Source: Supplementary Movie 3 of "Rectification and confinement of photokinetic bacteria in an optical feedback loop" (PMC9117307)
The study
The authors use E. coli carrying a light-driven proton pump (proteorhodopsin), sealed in a 10 µm high chamber without oxygen, so that green light sets how fast they swim. A projector lights the sample with patterns computed from an image of the same cells taken a moment earlier, and the authors test what this feedback does to the cells' movement and distribution.

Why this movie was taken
It shows the radial version of the feedback. A central disk (radius 91 µm) is lit uniformly. Outside it, a bright spot (radius 2.7 µm) is made for each cell, shifted 3.3 µm towards the centre and projected 0.1 s later over dim light. Mean swimming speed is 10 µm/s in bright and 5 µm/s in dim light. The feedback is switched off near the end, and a label says so. Single panel, dark-field, 10x objective: bacteria are white on black; the green light is filtered out of the camera image. The supplement gives playback as 100x and 10x, but the last frame is labelled 4x, so real timing is unsure. No scale bar is visible in the first and last frames.

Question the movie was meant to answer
How are the bacteria distributed and how do they move while the feedback runs, and does anything change when it is off?

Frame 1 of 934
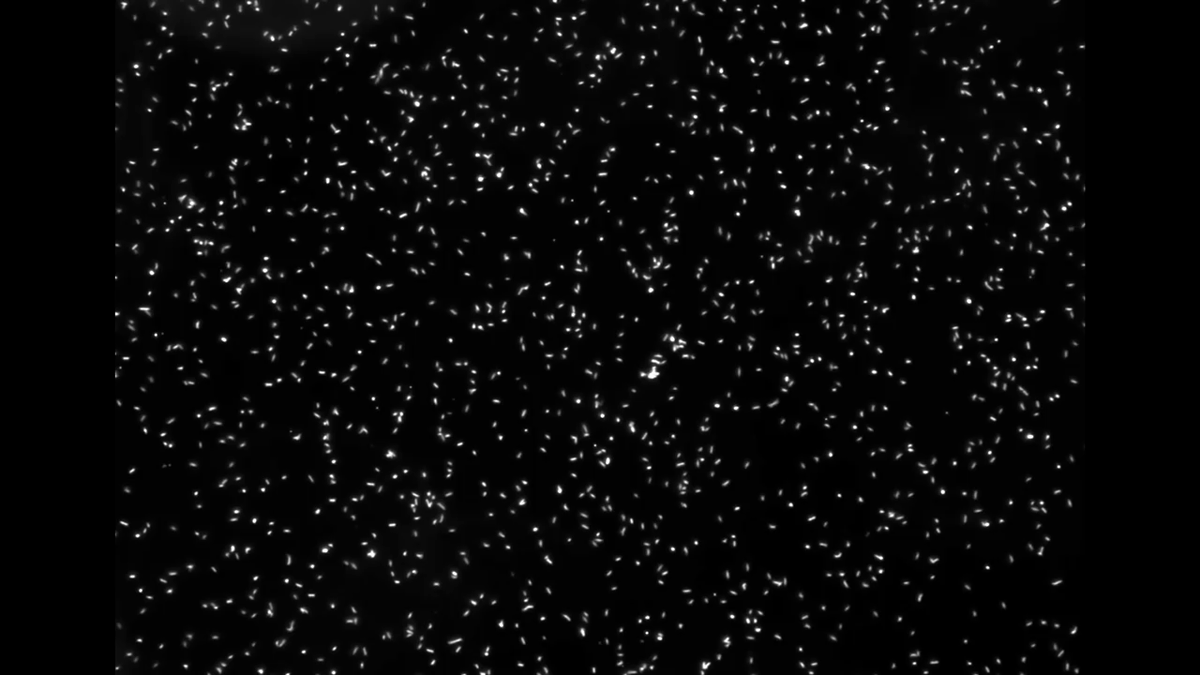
Each rod here is an E. coli cell whose flagellar motors run on the proton-motive force. In the sealed, oxygen-free chamber respiration can no longer sustain that force, so proteorhodopsin takes over: it absorbs green light and pumps protons out, and they flow back through the motors. More light therefore means faster swimming, but light does not steer the cell. Its heading is set by rotational diffusion, collisions and any tumbling.

The feedback tries to turn this speed control into directed transport. Each spot lies 3.3 µm inward with a 2.7 µm radius, so its edge falls just ahead of the cell's recorded position on the inward side. In the 0.1 s delay a cell swims roughly 0.5–1 µm, so an inward swimmer should enter bright light and an outward one stay in the dim. Inward runs would then be faster, giving net drift without sensing or turning. Inside the uniformly lit disk this bias should vanish.

At present the population looks close to unstructured: single cells are scattered across the field, pointing in many directions, with no dense disk or depleted surroundings. The small clump near the middle is probably cells stuck together or to the glass. A single frame cannot show swimming or whether feedback has begun.

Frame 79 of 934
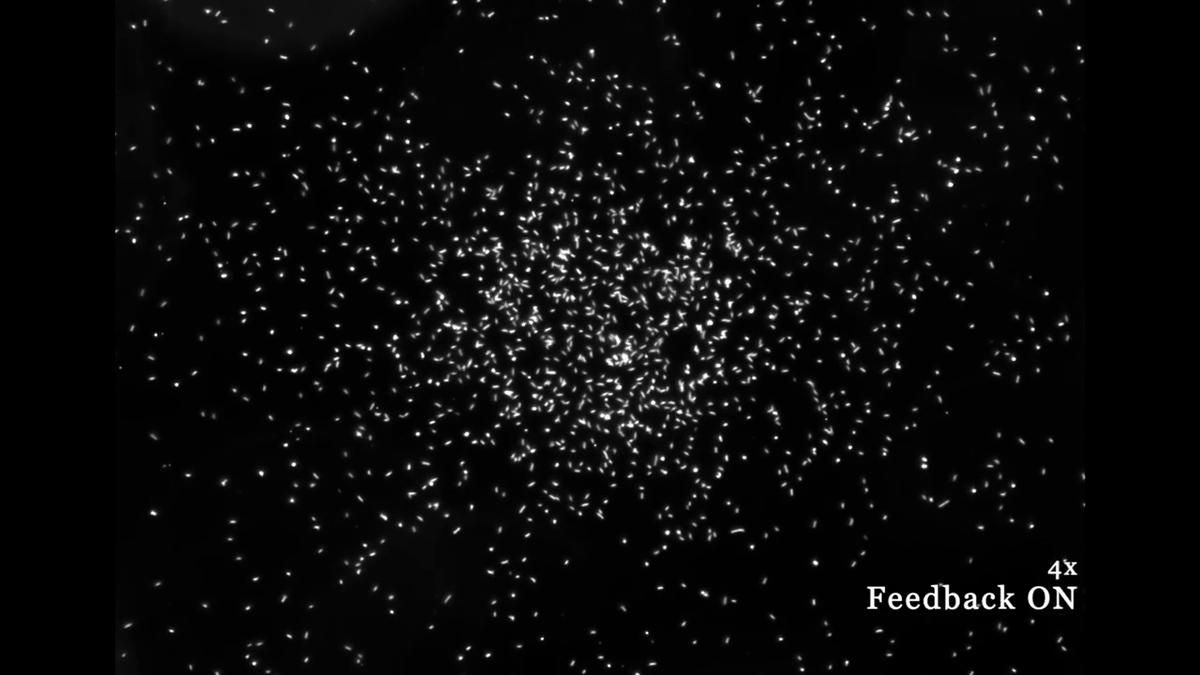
With the feedback on, the population is being pumped toward the centre. By now a crowded core with a ragged, graded rim has formed, while the outskirts have thinned. The core is first discernible about a third of the way through the interval and then fills steadily. Loss from the visible outskirts accounts for most of the central gain, and cell size looks unchanged, so this is mainly redistribution, not growth.

The predicted speed asymmetry is visible in the swimmers themselves: outside the core, cells heading inward cover about twice the distance per unit time of cells heading outward. Proteorhodopsin thus boosts the proton-motive force mainly in inward swimmers, as the feedback intends. Even with perfect bias, swimming at 10 µm/s inward and 5 µm/s outward would give only about 1.6 µm/s mean drift, consistent with a gradual build-up. Static light would do the opposite, since swimmers normally become sparse where they move fast (PMC6092124), yet here they gather in the bright disk.

Cells in the core still point every way, arguing against steering or alignment. The central clump shifts and changes shape, so it is probably loosely associated cells, not cells fixed to glass.

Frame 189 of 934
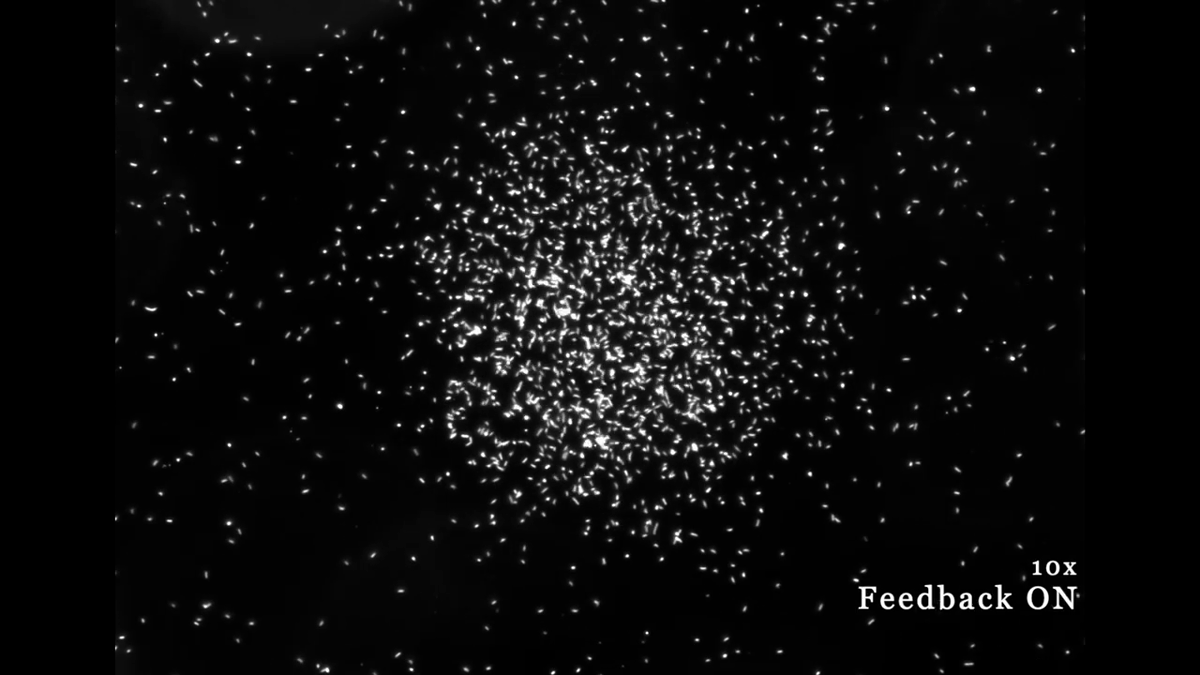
The feedback is still transporting cells inward, and the crowd fills without widening: the E. coli core nearly doubles in density while its half-density radius hardly changes. It is now a rounder, fairly broad disk with a graded edge, and the surroundings have thinned further. The breadth fits bias acting only outside the uniformly lit region: inside, proteorhodopsin should power motors about equally in every direction, so cells spread by random swimming. A cell that strays out is returned, since outward swimming was slower than inward as the crowd assembled, so the edge leaks but refills. A plain pull toward the centre point would instead be expected to give a peak.

The visible outskirts lose far fewer cells than the crowd gains, roughly a quarter by brightness, so most of the new cells have probably swum in from beyond the field, where the chamber continues. The playback label rises from 4x to 10x, so later frames span more real time each. Rods in the core remain variously oriented, and bright clusters keep changing place, which argues for retention of motile cells rather than adhesion or alignment.

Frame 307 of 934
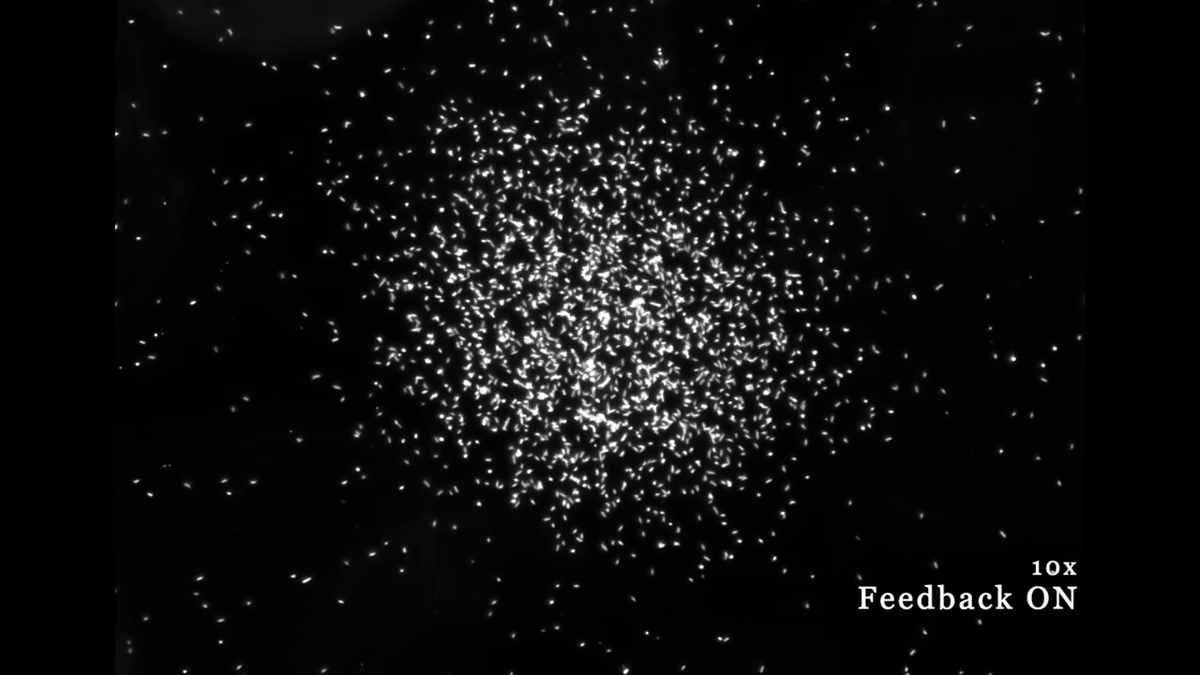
The E. coli swarm is settling towards a balance: inward transport still adds cells to the core, but increasingly it is countered by random swimming outward. The core is about a fifth denser and its fringe has spread, while the surroundings stay thin. The surroundings had too few cells left to supply this gain, so most newcomers have probably entered from beyond the field and crossed the sparse zone quickly. The light pattern thus appears to act as a trap that draws on a larger reservoir, and filling slows as escapes from the crowded rim grow.

The rim stays diffuse because the feedback biases swimming speed without confining cells; its width should reflect how far random swimming carries a cell against the inward drift. Crowding may widen it further: where neighbours lie within a few micrometres of each other, an outward swimmer can enter another cell's bright spot, giving its proteorhodopsin the boost meant for inward motion. That is a guess, as the light is not visible here.

Inside, dense patches and gaps keep rearranging and rods point every way, so the disk appears to be held by continual exchange of motile cells, with no sign of lasting aggregation.

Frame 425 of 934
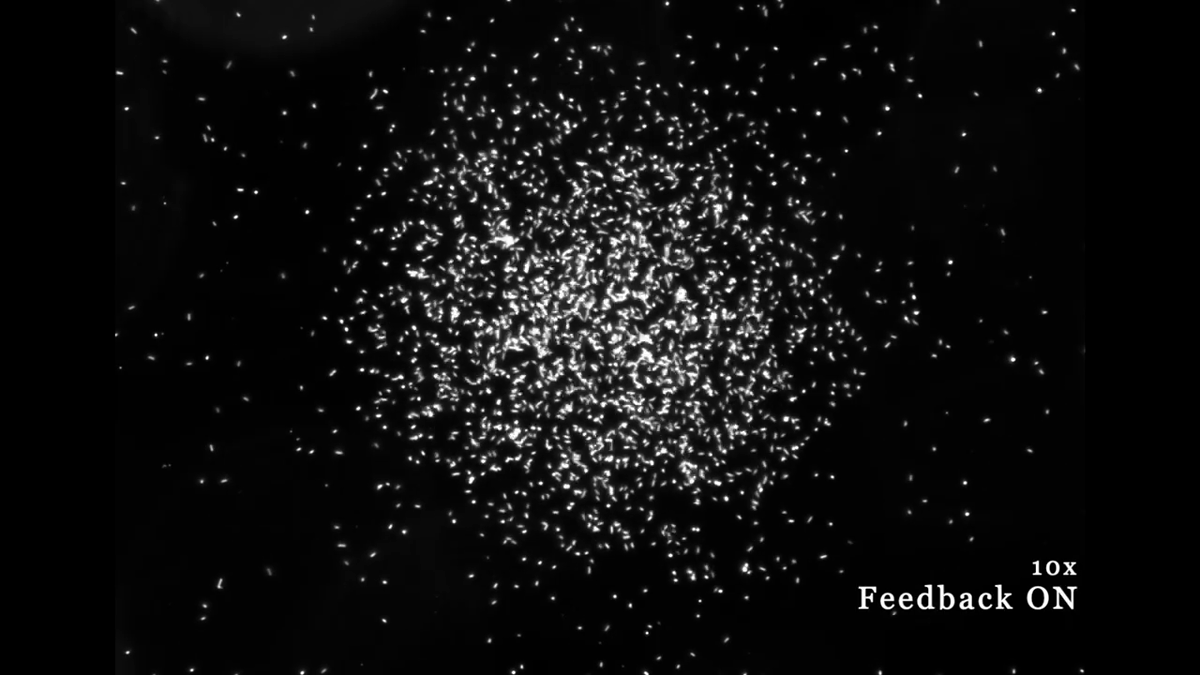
The E. coli swarm is close to a dynamic steady state: the inward bias still holds the cells together, but the core is no longer clearly filling. The interior is about as dense as before, while the populated area has widened modestly, with more cells in its outer zone. The far surroundings stay sparse; the few cells there are probably newcomers from beyond the field plus occasional escapees.

If drift and random spreading kept fixed strengths, extra cells should raise the density throughout, core included. Growth mainly at the fringe instead hints that transport weakens where cells crowd. This fits the earlier guess that neighbours' light spots overlap and speed up outward swimmers too, though a proportional rise that simply makes the sparse edge easier to see is not excluded.

Dense patches form and dissolve at different places in the core, and rods show no common heading, so proteorhodopsin-driven motility continues and the stable outline hides constant turnover.

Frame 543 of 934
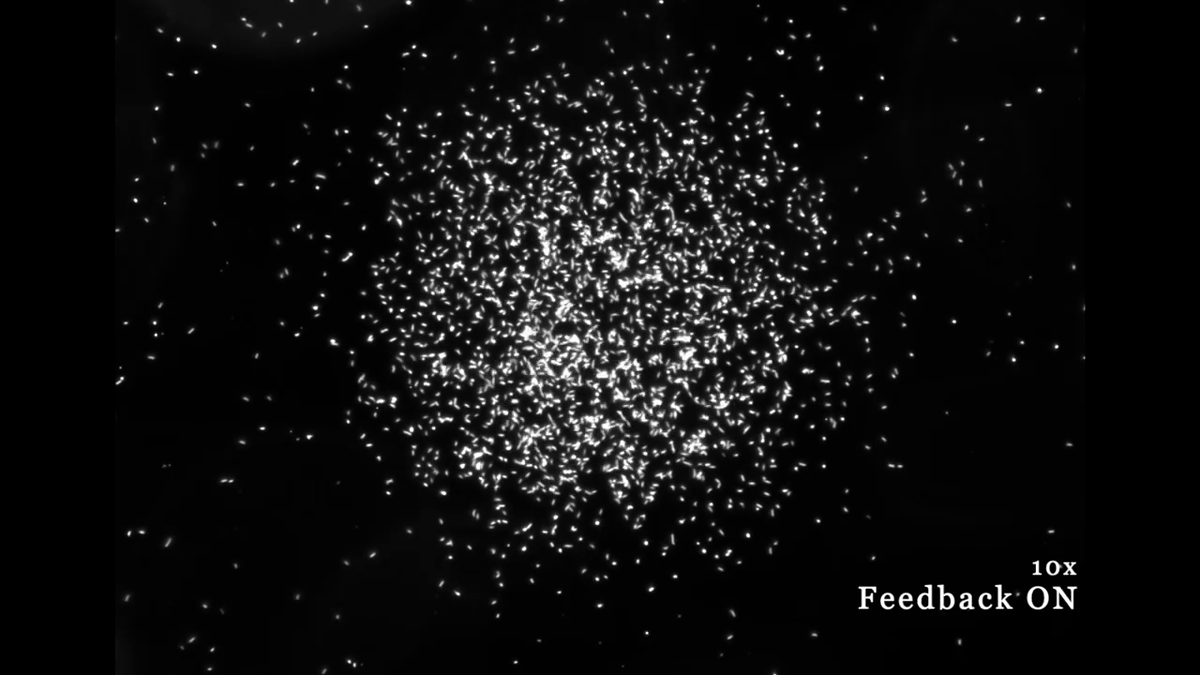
The E. coli swarm is now close to a dynamic steady state, with inward transport and random swimming outward nearly balanced. The surroundings stay sparse, and the small bulges of the rim come and go. A slow gain continues, and it falls at the fringe: the outer zone becomes nearly a tenth denser while the core does not change. This continues the pattern that prompted my guess that crowding weakens transport, since cells added under fixed drift should thicken the core as well. Other limits on core density are not excluded, such as cells in the way of one another.

Inside, cells are continually rearranged. The densest patch moves from near the centre to off-centre, while gaps open and close elsewhere with no steady trend, as expected when independently swimming cells meet by chance in a uniformly lit region. Rods still share no heading. This persistent reshuffling suggests that proteorhodopsin still powers motility, so the stable crowd is not a jam of stalled cells. Whether its outline depends on the feedback can only be tested by switching it off.

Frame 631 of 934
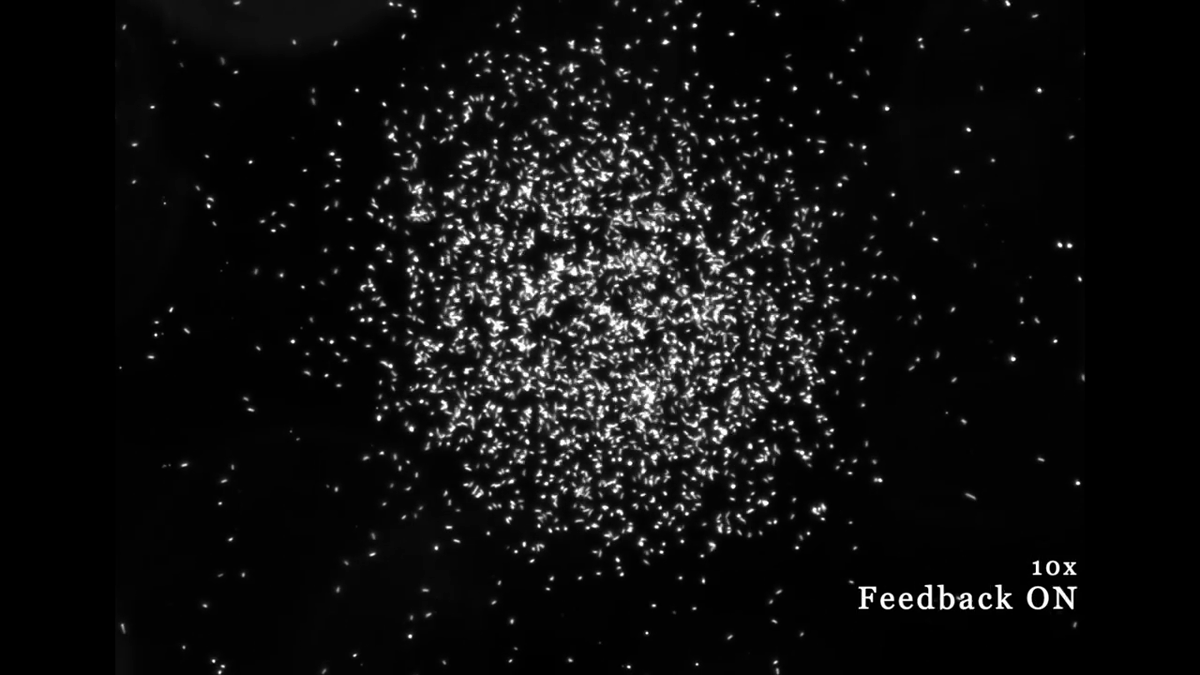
The E. coli swarm stays very close to its dynamic steady state. Its extent, core density and sparse surroundings are essentially unchanged, and the small bulges that come and go on its rim are no larger than the usual fluctuations. The net gain of cells has slowed to about two percent, so arrivals and escapes nearly balance across the leaky edge.

Beneath this constancy, the cells keep changing places. The off-centre dense patch has dispersed, other patches and gaps have formed elsewhere, and the rods still share no heading. Persistent mixing argues against both growing aggregates and a widespread loss of motility, so proteorhodopsin is probably still powering the flagellar motors.

This is a balance that has to be paid for continuously: random swimming alone would spread the crowd, so holding it presumably requires light that keeps favouring inward swimmers over outward ones. The feedback is still on, so that dependence remains untested.

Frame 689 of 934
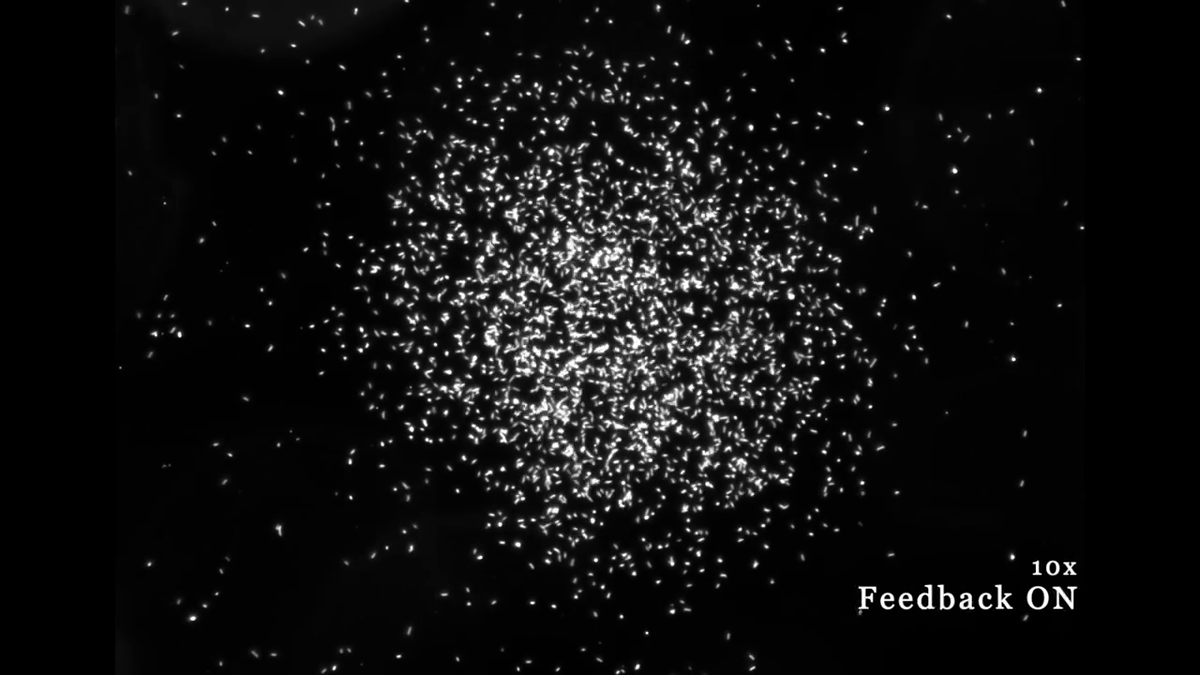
The E. coli swarm remains in its dynamic steady state. With the feedback still on, the crowded core keeps roughly the same extent and the surroundings stay sparse. The core looks a little more concentrated now than at the start, but its density rises and falls by about as much in between, so this is no evidence of renewed filling.

Cells still change neighbours throughout: the former dense patches have dissolved, new ones have formed, and gaps open at the rim and refill. Such fluctuations are expected when a few thousand independent swimmers mix at random, and they give no sign of cells sticking together or sharing a heading. Motors probably remain powered by proteorhodopsin, so the unchanged outline still reflects losses matched by returns, not stalled cells. How much of that return depends on the inward-shifted spots remains untested until the feedback stops.

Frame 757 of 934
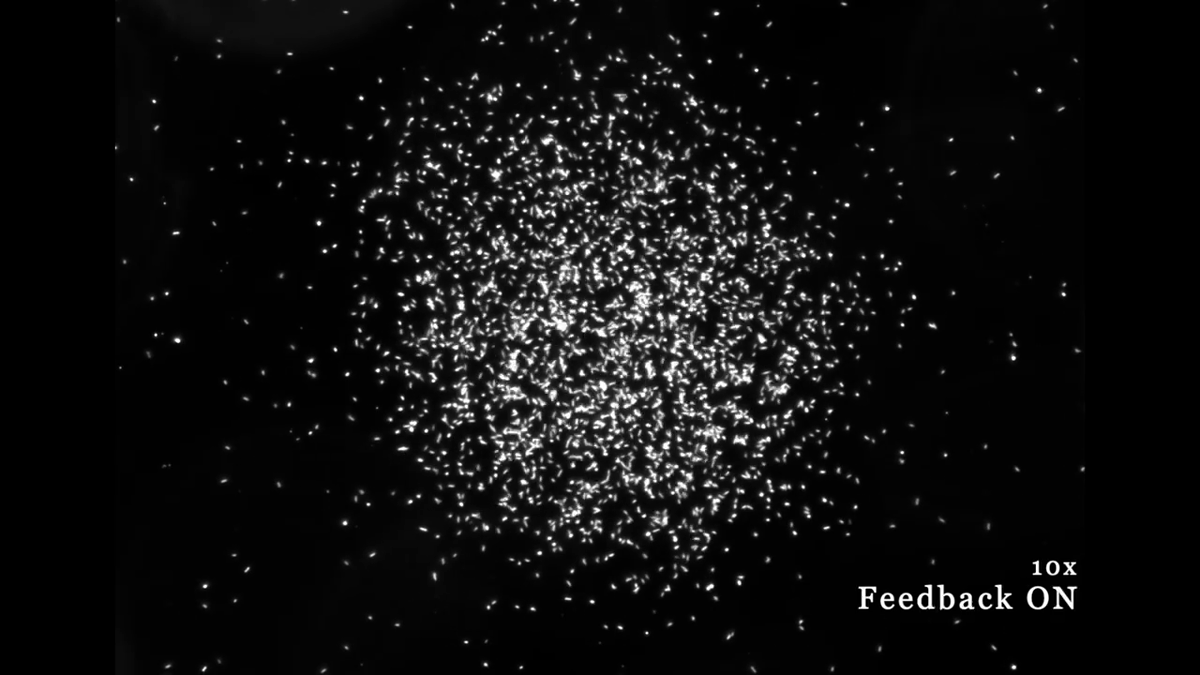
The E. coli swarm stays in its near-steady state under continued feedback, with about the same extent and sparse surroundings. The slight concentration of the core at the start of this interval has relaxed into a more even spread, which supports reading it as a chance fluctuation. Cells at the rim thin out in one place and fill in at another, with only a slight net gain. Together with the preceding stretches, since about frame 543, this creep has added several percent more cells, mostly in the fringe, so capture from beyond the field probably has not quite ended.

Within the core, dense patches and gaps are replaced by others elsewhere and rods still point every way. This is what independent swimmers should do where uniform light gives proteorhodopsin no directional bias to pass on to the motors. Because mixing continues while the outline holds, cells are probably still crossing the rim and being returned by faster inward swimming. Whether the feedback is what returns them is still untested.

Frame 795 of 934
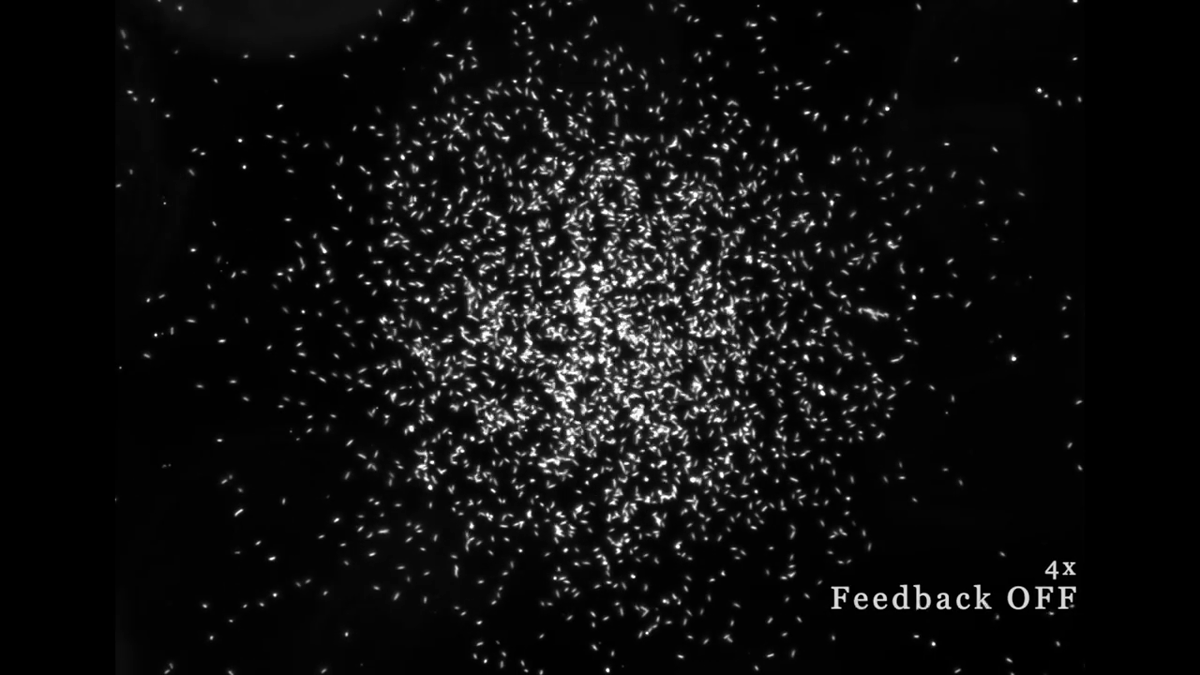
With the feedback off, the E. coli swarm begins to disperse, so the steady state did depend on the closed loop. Its outline holds while the feedback runs, but soon after the switch cells spread outward on all sides: the rim frays, the sparse surroundings fill, and the core thins toward its edges, leaving a graded heap that is densest near the middle. This exceeds the earlier rim fluctuations, which never advanced on all sides at once.

Without the inward-shifted spots, proteorhodopsin no longer favours inward swimmers, so a cell that leaves the core keeps its speed. The newcomers outside the old rim are fast cells heading outward, and their rods begin to line up along the radius. They were not turned by the light: a crowd of randomly oriented swimmers releases outward-pointing ones first, and these keep their course for a while. Such quick spreading is too much for passive Brownian motion of rods this size, so the motors are still powered, probably by light, although the new light pattern is not visible. It also argues against adhesion or attraction between cells, which should have kept the crowd together. The label returns to 4x, as during the first assembly, so each frame now spans less real time than just before.

